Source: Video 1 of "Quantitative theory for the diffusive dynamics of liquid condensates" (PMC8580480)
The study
The authors develop a physical theory for how labelled molecules move within, into and out of liquid condensates, and compare it with photobleaching (FRAP) experiments on protein droplets and synthetic polymer droplets.

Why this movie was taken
It is the PGL-3 example. PGL-3 is a main protein of C. elegans P granules; here the purified, fluorescently labelled protein forms droplets in vitro, with no cells. The whole droplet was bleached, then imaged at its midplane on a spinning disk confocal (488 nm laser). The movie starts after a time lag following bleaching. Left: the droplet; orange-yellow is a display colour for fluorescence from unbleached PGL-3. Middle and right: intensity averaged around the droplet against distance from its centre (µm), data in orange, model in black. Middle: diffusion equation for the inside only, using the measured edge intensity (Eq. 1); the dashed grey line is an intensity offset. Right: full model covering inside and outside (Eq. 6). Data close to the edge are left out. The clock is in seconds, from 180 to 1998 s. The salt concentration for this droplet is not stated.

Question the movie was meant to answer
How does fluorescence change across the droplet over time after bleaching, and how do the two models compare with the measured profiles?

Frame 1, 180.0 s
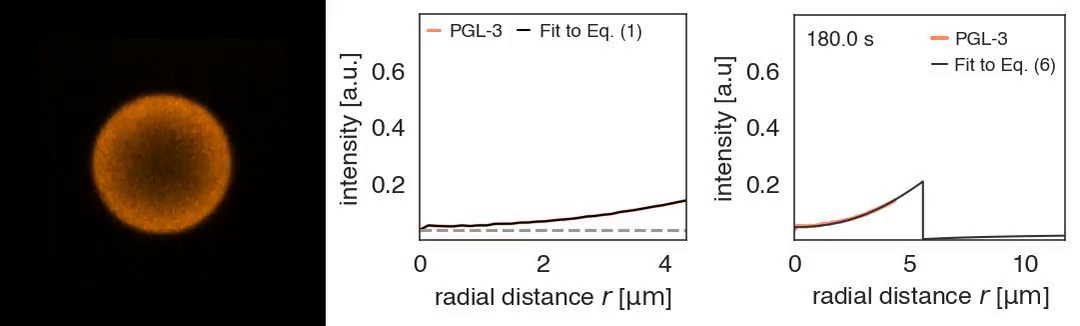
The system is a single condensate of purified PGL-3, a protein-rich liquid phase coexisting with a dilute solution of the same protein. In worms PGL-3 helps build P granules; here there are no cells, RNA partners or enzymes, so movement should be passive. At equilibrium, molecules constantly leave and enter across the interface while the droplet keeps its size and composition. Bleaching makes that hidden exchange visible: the bleached proteins remain but are dark, so fluorescence reports unbleached PGL-3, not total protein. Recovery requires diffusion through the dilute phase, crossing of the interface and diffusion through the dense interior, and the experiment asks how these steps together set the profile.

By 180 s, unbleached PGL-3 has already entered from all sides but has barely penetrated the core. The rim is bright and the centre dim, with the measured profile rising from about 0.05, just above the offset, to about 0.14 at 4.3 µm. Such a smooth gradient suggests that mixing inside is slow relative to supply at the edge. Eq. 1 cannot yet be judged: its curve repeats the data down to their small irregularities, so the measured profile evidently serves as its starting condition. The full model is a smooth curve that already lies close to the data. It places the interface near 5.5 µm and predicts scarce unbleached protein just outside, rising outward, but no measured outside profile is plotted to test this.

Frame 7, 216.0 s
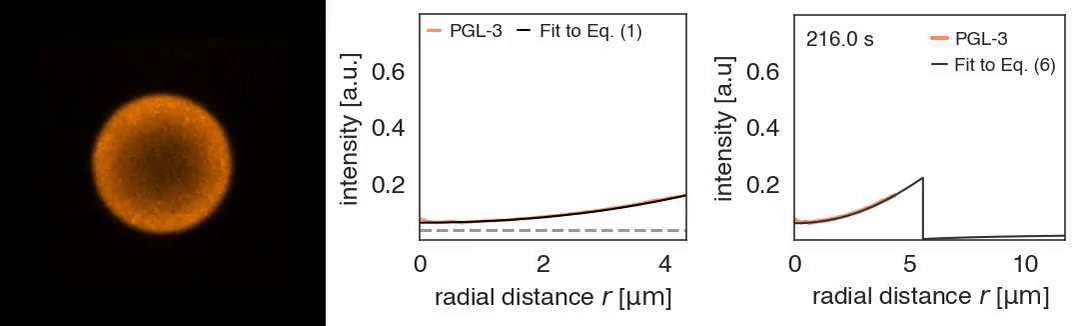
Unbleached PGL-3 keeps entering and is now reaching the core by diffusing inward through the dense phase. Over 36 s the measured signal rises gradually from about 0.05 to 0.065 at the centre and from 0.14 to 0.16 at 4.3 µm, so the centre's small excess over the offset roughly doubles. The droplet's size does not visibly change, which favours one-for-one exchange with bleached protein over net growth.

The profile climbs almost in parallel while staying steep. Molecules therefore arrive at the rim about as fast as the interior passes them on, and neither step has yet flattened the gradient. If the droplet is a sphere with simple diffusion, this curvature and rate of rise imply roughly 0.015 µm²/s inside, which fits a viscous, crowded liquid.

Both models track the data; the small mismatch at the very centre is probably noise, since few pixels are averaged there.

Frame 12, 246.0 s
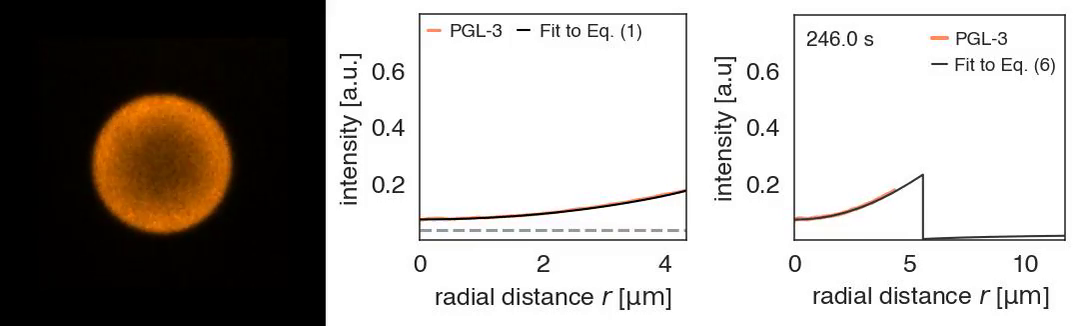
Unbleached PGL-3 keeps entering at the surface and working inward, still without mixing through the droplet. Over these 30 s, the measured signal rises from about 0.065 to 0.075 at the centre and from just under 0.16 to just over 0.17 at 4.3 µm, a steady climb at much the same pace as before. Droplet size and the bright-rim, dim-core pattern persist, as expected for passive exchange. Curvature and rate again give about 0.015 µm²/s inside.

The full model's interface value rises only slightly, from about 0.22 to 0.23, while its profile outside still dips toward the droplet. One reading is that the dense phase absorbs unbleached protein and locally depletes the dilute phase, so outside supply helps limit recovery; without outside data, this remains inference.

The centre mismatch has disappeared, supporting noise, and both models still follow the measurements.

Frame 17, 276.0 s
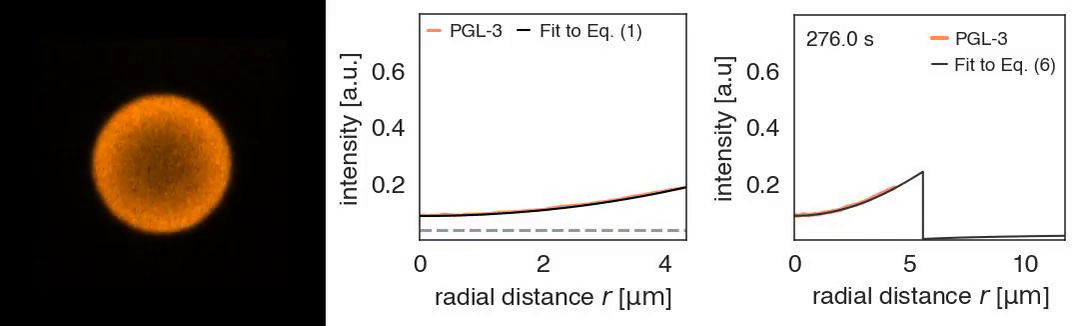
Unbleached PGL-3 continues to replace bleached protein, and the core is gaining ground in relative terms. Over 30 s, the measured signal rises by just over 0.01 at both the centre (to about 0.09) and 4.3 µm (to just under 0.19). The absolute difference therefore stays near 0.10, but above the offset the centre has gone from about 31% of the 4.3 µm value to about 36%.

A nearly parallel rise is what diffusion gives when supply at the surface changes slowly: the gradient stays just steep enough to carry molecules inward. At about 0.015 µm²/s, protein takes a few minutes to spread through the droplet. Droplet size is unchanged and the gradient remains smooth, with no sign of internal flow.

Both models still match. Because Eq. 1 takes the edge intensity as given, its agreement supports simple diffusion inside but cannot show what limits supply.

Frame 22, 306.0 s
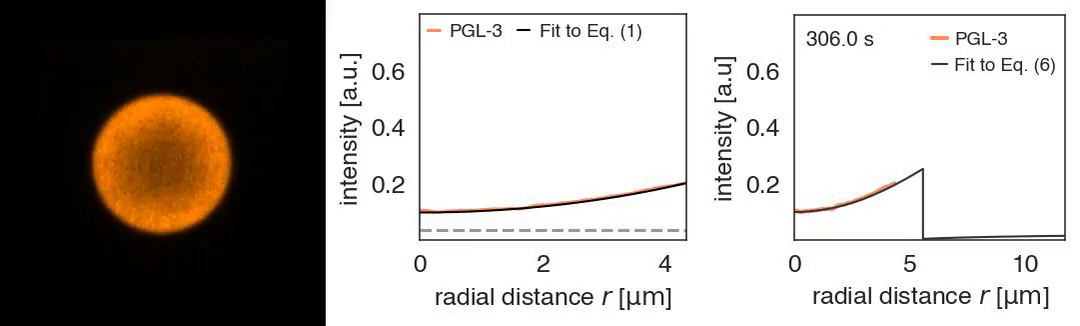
Unbleached PGL-3 keeps seeping in and spreading toward the core, with no change in regime. Over these 30 s, the measured signal rises by just over 0.01 to roughly 0.10 at the centre and 0.20 at 4.3 µm, so the difference across the interior stays near 0.10. Above the offset, the centre now holds about 41% of the 4.3 µm value. The droplet keeps its size and round outline, as one-for-one exchange predicts.

Strong partitioning probably helps explain the slow pace. In the full model, the profile falls from about 0.25 just inside the interface to nearly zero just outside. A dense droplet therefore has a large stock of bleached protein to replace, while each volume of dilute solution delivers few unbleached molecules. A resistant interface could also slow entry: in earlier work, additional slow coarsening of PGL-3 condensates was attributed to interface-limited flux (PMC11424094). These inside-only data cannot exclude it.

Eq. 1 still follows the data closely. Eq. 6 has begun to fall slightly below them near 4 µm, by under 0.01, though it still fits the core.

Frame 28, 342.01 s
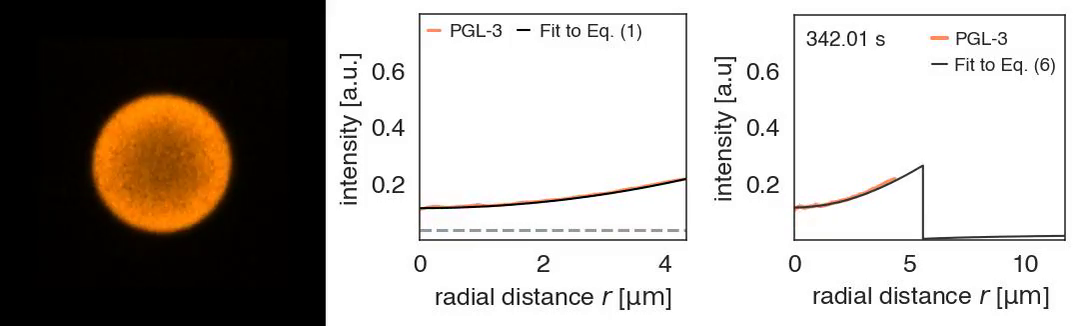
Unbleached PGL-3 keeps replacing bleached protein in the same slow, inward-diffusing regime. Over 36 s, the measured signal rises by about 0.015, to nearly 0.12 at the centre and about 0.215 at 4.3 µm. Above the offset, the centre now holds about 46% of the 4.3 µm value, while the absolute difference stays near 0.10. Curvature and rate still give about 0.015 µm²/s inside.

The centre has yet to reach the 0.14 that 4.3 µm already showed at 180 s, so it trails by more than 160 s. That lag reflects slow mixing in the dense phase together with the pace at which the outer region brightens. Both dense-phase diffusion and supply at the surface therefore probably shape recovery.

Eq. 1 follows the data closely. Eq. 6 sits slightly below them near 4 µm, consistently rather than flickering as at the centre. This may be a small compromise in fitting inside and outside together, too small to argue against the model.

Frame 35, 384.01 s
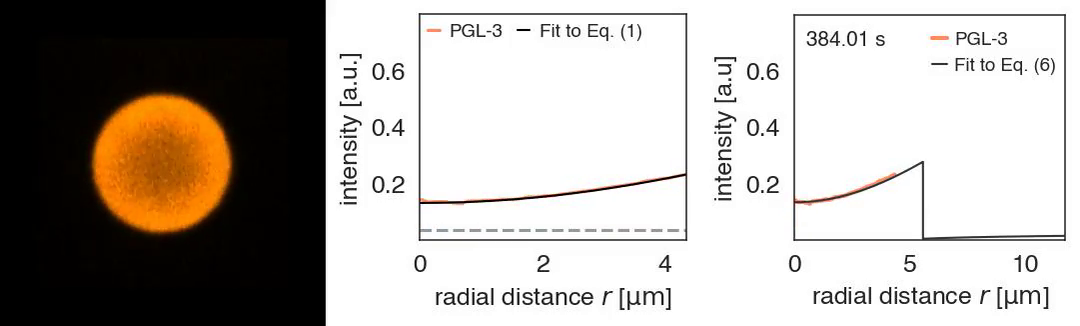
PGL-3 exchange has now brought the core to about half the recovery of the outer region, still by slow inward diffusion. Over 42 s, the measured signal rises by nearly 0.02 at the centre, to about 0.135, and by about 0.015 at 4.3 µm, to just over 0.23. Above the offset, the centre is thus at half the 4.3 µm value, although the absolute difference stays near 0.10. The bright shell looks almost uniform because its display changes little over this range; the measured profile still slopes.

The centre has almost reached the 0.14 that 4.3 µm showed at 180 s, making the lag about 200 s. The curvature and rate of rise again give about 0.014 µm²/s, so the dense phase shows no sign of stiffening or a change in mobility. Unchanged size still favours one-for-one exchange.

Eq. 1 remains very close; Eq. 6 keeps its slight shortfall near 4 µm.

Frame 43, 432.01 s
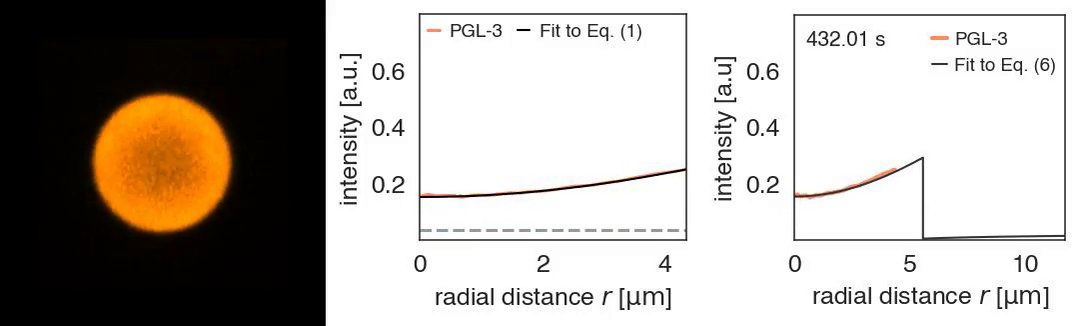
PGL-3 exchange continues in the same way, but the balance is starting to tip: the core is now gaining at least as fast as the region nearer the surface. Over 48 s, the measured signal rises by about 0.02 to roughly 0.155 at the centre, and by slightly less to about 0.25 at 4.3 µm. Above the offset, the centre holds about 57% of the outer value.

Since 306 s, the outer rise has averaged about 0.004 every 10 s, roughly a fifth slower than over the preceding two minutes, while the centre has kept its pace. This is probably because the core responds late to earlier, faster entry, whereas net entry weakens as the droplet fills. The change is modest, and the gradient still persists.

The centre now trails 4.3 µm by about 220 s. A slower outer rise lengthens this lag even at constant mobility, and curvature and rate still give about 0.014 µm²/s, so the growing lag need not mean stiffening.

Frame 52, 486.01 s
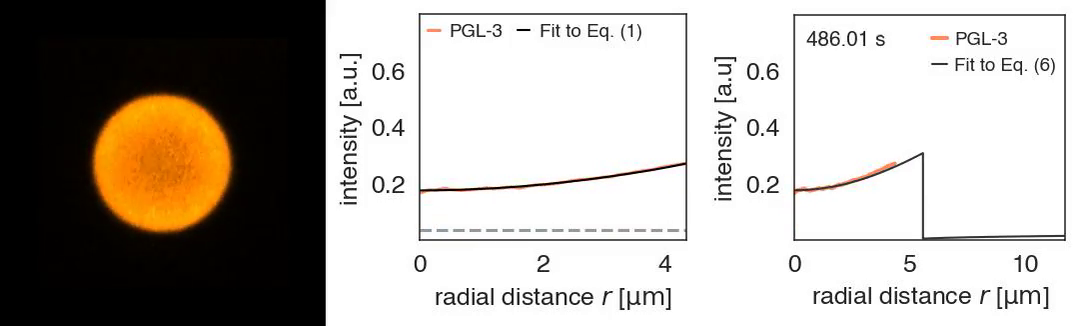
Unbleached PGL-3 keeps entering across the surface and diffusing into the core, while the slight easing of net entry continues. Over 54 s, the measured signal rises by about 0.02 at both places, to roughly 0.18 at the centre and 0.27 at 4.3 µm. Their difference is now just over 0.09, and above the offset the centre holds about 61% of the outer value.

The outer region gains under 0.004 every 10 s, about a quarter less than in the first two minutes, whereas the centre has slowed far less. This supports the idea that the balance is tipping toward the core: the core is still receiving molecules that entered earlier and faster. The gradient has flattened only slightly, so protein is still carried inward at nearly its earlier rate. Curvature and rate still give about 0.014 µm²/s inside.

The dim core looks smaller, but the profile shows no sharp front: mixed bleached and unbleached protein brightens smoothly at every radius. Droplet size is unchanged, and Eq. 6 now runs about 0.01 below the data near 4 µm.

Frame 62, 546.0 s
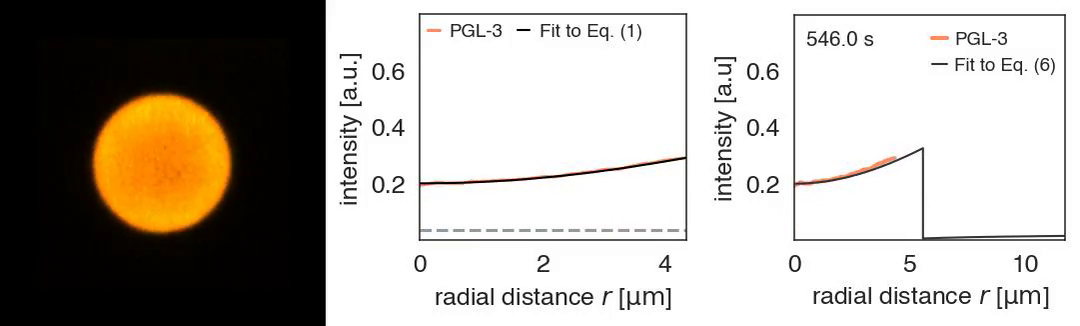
Unbleached PGL-3 continues to enter and spread inward, and the droplet now seems to have settled into a quasi-steady pattern: supply across the surface probably sets how fast it brightens, while slow diffusion inside sets how far the core lags. Over these 60 s, the measured signal rises by about 0.025 at the centre, to about 0.20, and by about 0.02 at 4.3 µm, to about 0.29. Their difference shrinks to just under 0.09, and above the offset the centre reaches roughly 65% of the outer value.

The measured curve is close to a parabola, the shape expected in a sphere fed steadily from its surface once memory of the initial bleach has faded. At about 0.014 µm²/s, that fading should take roughly 230 s, so the timing fits.

The core's fine grain changes position and fades as signal rises, suggesting noise rather than PGL-3 clusters. Droplet size is unchanged. Eq. 1 overlaps the data, while Eq. 6's shortfall near 4 µm widens slightly, to about 0.013.

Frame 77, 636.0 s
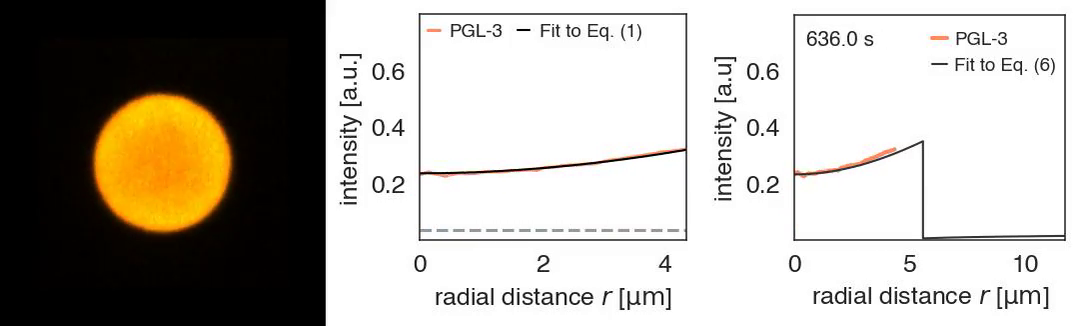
Unbleached PGL-3 is still entering and diffusing inward, and the core is slowly catching up with the outer region. Over 90 s, the measured signal rises by just over 0.03 at the centre, to nearly 0.24, and by about 0.03 at 4.3 µm, to about 0.32. Above the offset, the centre now holds roughly 70% of the outer value. Their difference has drifted from nearly 0.10 near 340 s to about 0.085, as expected when net entry eases while bleached protein is replaced: the outer region now gains about 0.003 every 10 s.

Curvature and rate still give 0.01-0.02 µm²/s, so the dense phase shows no sign of stiffening, and its size holds. Eq. 1 still overlaps the data. Eq. 6 now falls about 0.016 short near 4 µm, a slightly wider and persistent gap. The real supply up to now may be a little faster than the full model allows.

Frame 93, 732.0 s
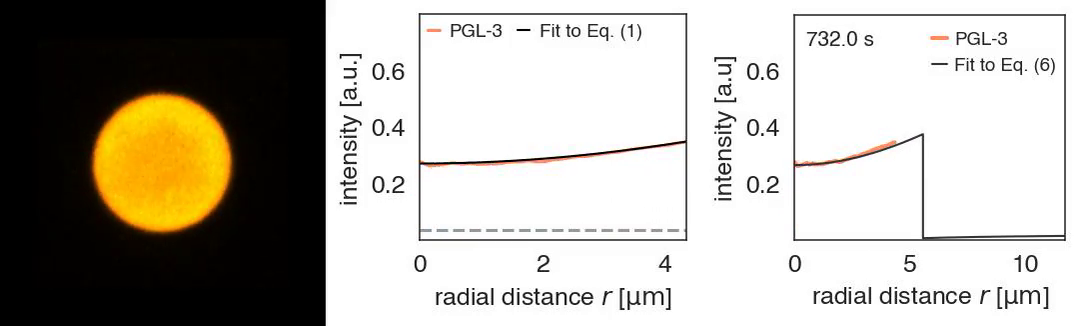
Exchange continues, with net entry of unbleached PGL-3 still easing and inward diffusion still narrowing the core's lag. Over 96 s, the measured signal rises by about 0.03 at the centre, to roughly 0.27, and slightly less at 4.3 µm, to about 0.35. The outer region gains about 0.003 every 10 s, against nearly 0.005 between 180 and 306 s. Probably, as bright molecules replace dark ones, more of those leaving are bright too, so the net gain shrinks even if exchange is unchanged.

The inside difference falls to about 0.08, and above the offset the centre holds about 75% of the outer value. Slower brightening with a shallower gradient still implies about 0.013 µm²/s, so there is no sign of hardening. Size holds.

Eq. 6's shortfall near 4 µm has stopped widening. Eq. 1 now runs marginally above the data through the inner half of the droplet, by about 0.004 near the centre and less at mid-radius, too little to question simple diffusion.

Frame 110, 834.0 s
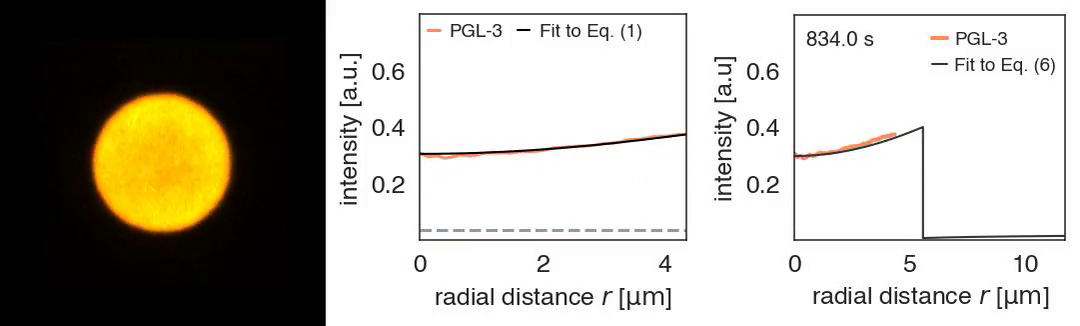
Unbleached PGL-3 keeps replacing bleached protein, at a pace little different from the previous interval. Over 102 s, the measured signal rises by about 0.03 to just under 0.30 at the centre, and slightly less to about 0.375 at 4.3 µm. Their difference narrows to about 0.075, and above the offset the centre now holds 77-78% of the outer value.

The persistent gradient shows that the droplet is still filling and that the core remains out of balance with the surface. Rate and curvature still imply about 0.013 µm²/s, with unchanged size and no sign of hardening.

Eq. 1's slight excess is now clearest within about 1 µm of the centre, where it repeatedly sits about 0.005 above the data. Noise alone may therefore not explain it: the core could be filling marginally slower than predicted, although few pixels are averaged there. Eq. 6 matches the centre better but still falls about 0.014 short near 4 µm.

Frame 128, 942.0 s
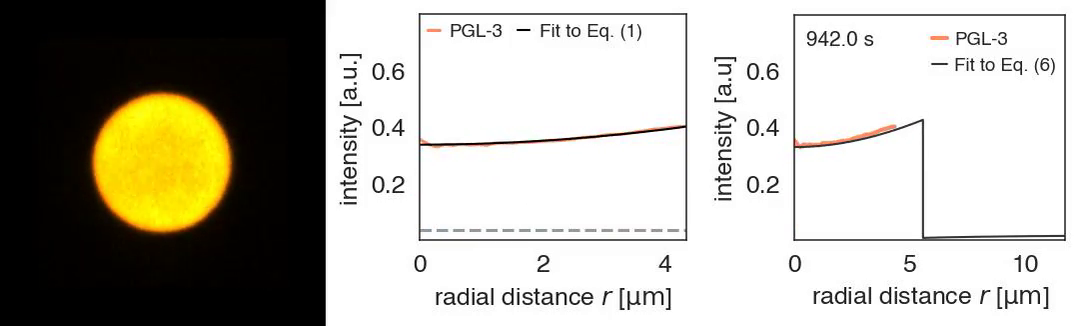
The droplet is still filling, and the core is closing in on the outer region as unbleached PGL-3 spreads inward. Over 108 s, the measured signal rises by about 0.035 at the centre, to nearly 0.34, and just under 0.03 at 4.3 µm, to about 0.40. The difference falls to roughly 0.07, and above the offset the centre holds just over 80% of the outer value.

Since the earliest minutes, the outer rise has slowed by nearly half, while the gradient has dropped by about a third. Such a joint decline fits weakening net entry into a liquid of unchanged mobility, again about 0.013 µm²/s. The slowing suggests a filling time of very roughly 1000 s, several times the internal mixing time, so supply from outside or across the interface probably limits recovery.

Eq. 1 still averages about 0.005 above the data near the centre, although the two touch at the end of this interval. Eq. 6 still falls short, by about 0.016 near 4 µm and less toward the centre.

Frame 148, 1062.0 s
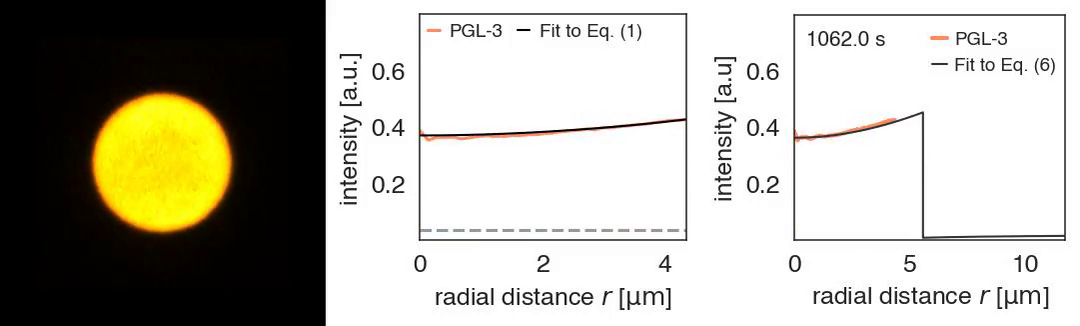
The droplet is still filling, but ever more slowly, as PGL-3 exchange swaps out the remaining bleached protein. Over 120 s, the measured signal rises by about 0.03 near the centre, to roughly 0.365, and by about 0.025 at 4.3 µm, to just under 0.43. The outer region gains about 0.002 every 10 s, less than half its earliest pace. The difference falls to just over 0.06 and the centre reaches about 84% of the outer value, so the interior keeps evening out. Size holds, and rate and curvature again give about 0.013 µm²/s.

Eq. 1 again runs up to about 0.01 above the data within roughly 1.5 µm of the centre, and persistently. Slightly slower inward transport could cause it, as could slow bleaching by the imaging light, which would cost long-resident core molecules most. Meanwhile Eq. 6's shortfall near 4 µm has narrowed to about 0.01, suggesting that real entry is now easing slightly faster than the full model predicts.

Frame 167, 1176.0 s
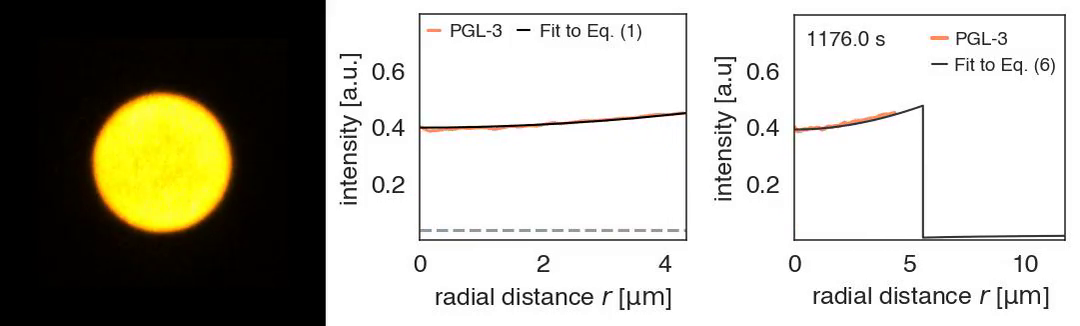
Unbleached PGL-3 is still replacing bleached protein, and the core is drawing closer to the outer region. Over 114 s, the measured signal rises by about 0.03 near the centre, to just over 0.39, and by slightly less at 4.3 µm, to about 0.45. The difference falls to about 0.055, and above the offset the centre now holds about 87% of the outer value. The outer region still gains about 0.002 every 10 s. The dim core has almost vanished, though the remaining slope shows that unbleached molecules still have a net inward drift. Rate and gradient again imply about 0.013 µm²/s, and size holds, so the liquid shows no sign of ageing.

Eq. 1's excess near the centre is slightly smaller but still averages about 0.005, with data touching the curve at times. It is too small to separate slightly slower core transport from imaging bleaching or a fitting compromise. Eq. 6's shortfall near 4 µm has narrowed again, to under 0.01, which keeps alive the idea that entry is easing faster than the model predicts.

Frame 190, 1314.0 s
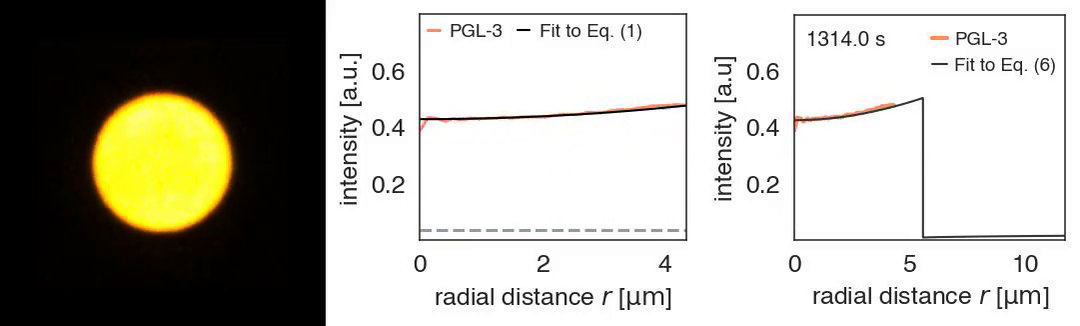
PGL-3 exchange is still replacing bleached protein, and the droplet interior is nearing uniformity well before the droplet has finished filling. Over 138 s, the measured signal rises by about 0.03 to roughly 0.43 near the centre and 0.48 at 4.3 µm. The difference is now close to 0.05, and above the offset the core holds nearly 90% of the outer value.

The outer region still gains about 0.002 every 10 s, so this interval shows no further slowing. Extrapolating the longer slowing as a single exponential gives a plateau near 0.65, so the droplet is perhaps 70-75% recovered; the value creeps up when the earliest minutes are left out, so it is a loose guide. Mixing nearly complete while filling is not supports supply from outside or across the interface as the main limit. Mobility still comes out near 0.013 µm²/s, and size holds.

Eq. 1 follows the data, with brief dips at the very centre that come and go. Eq. 6 runs only about 0.005 low near 4 µm.

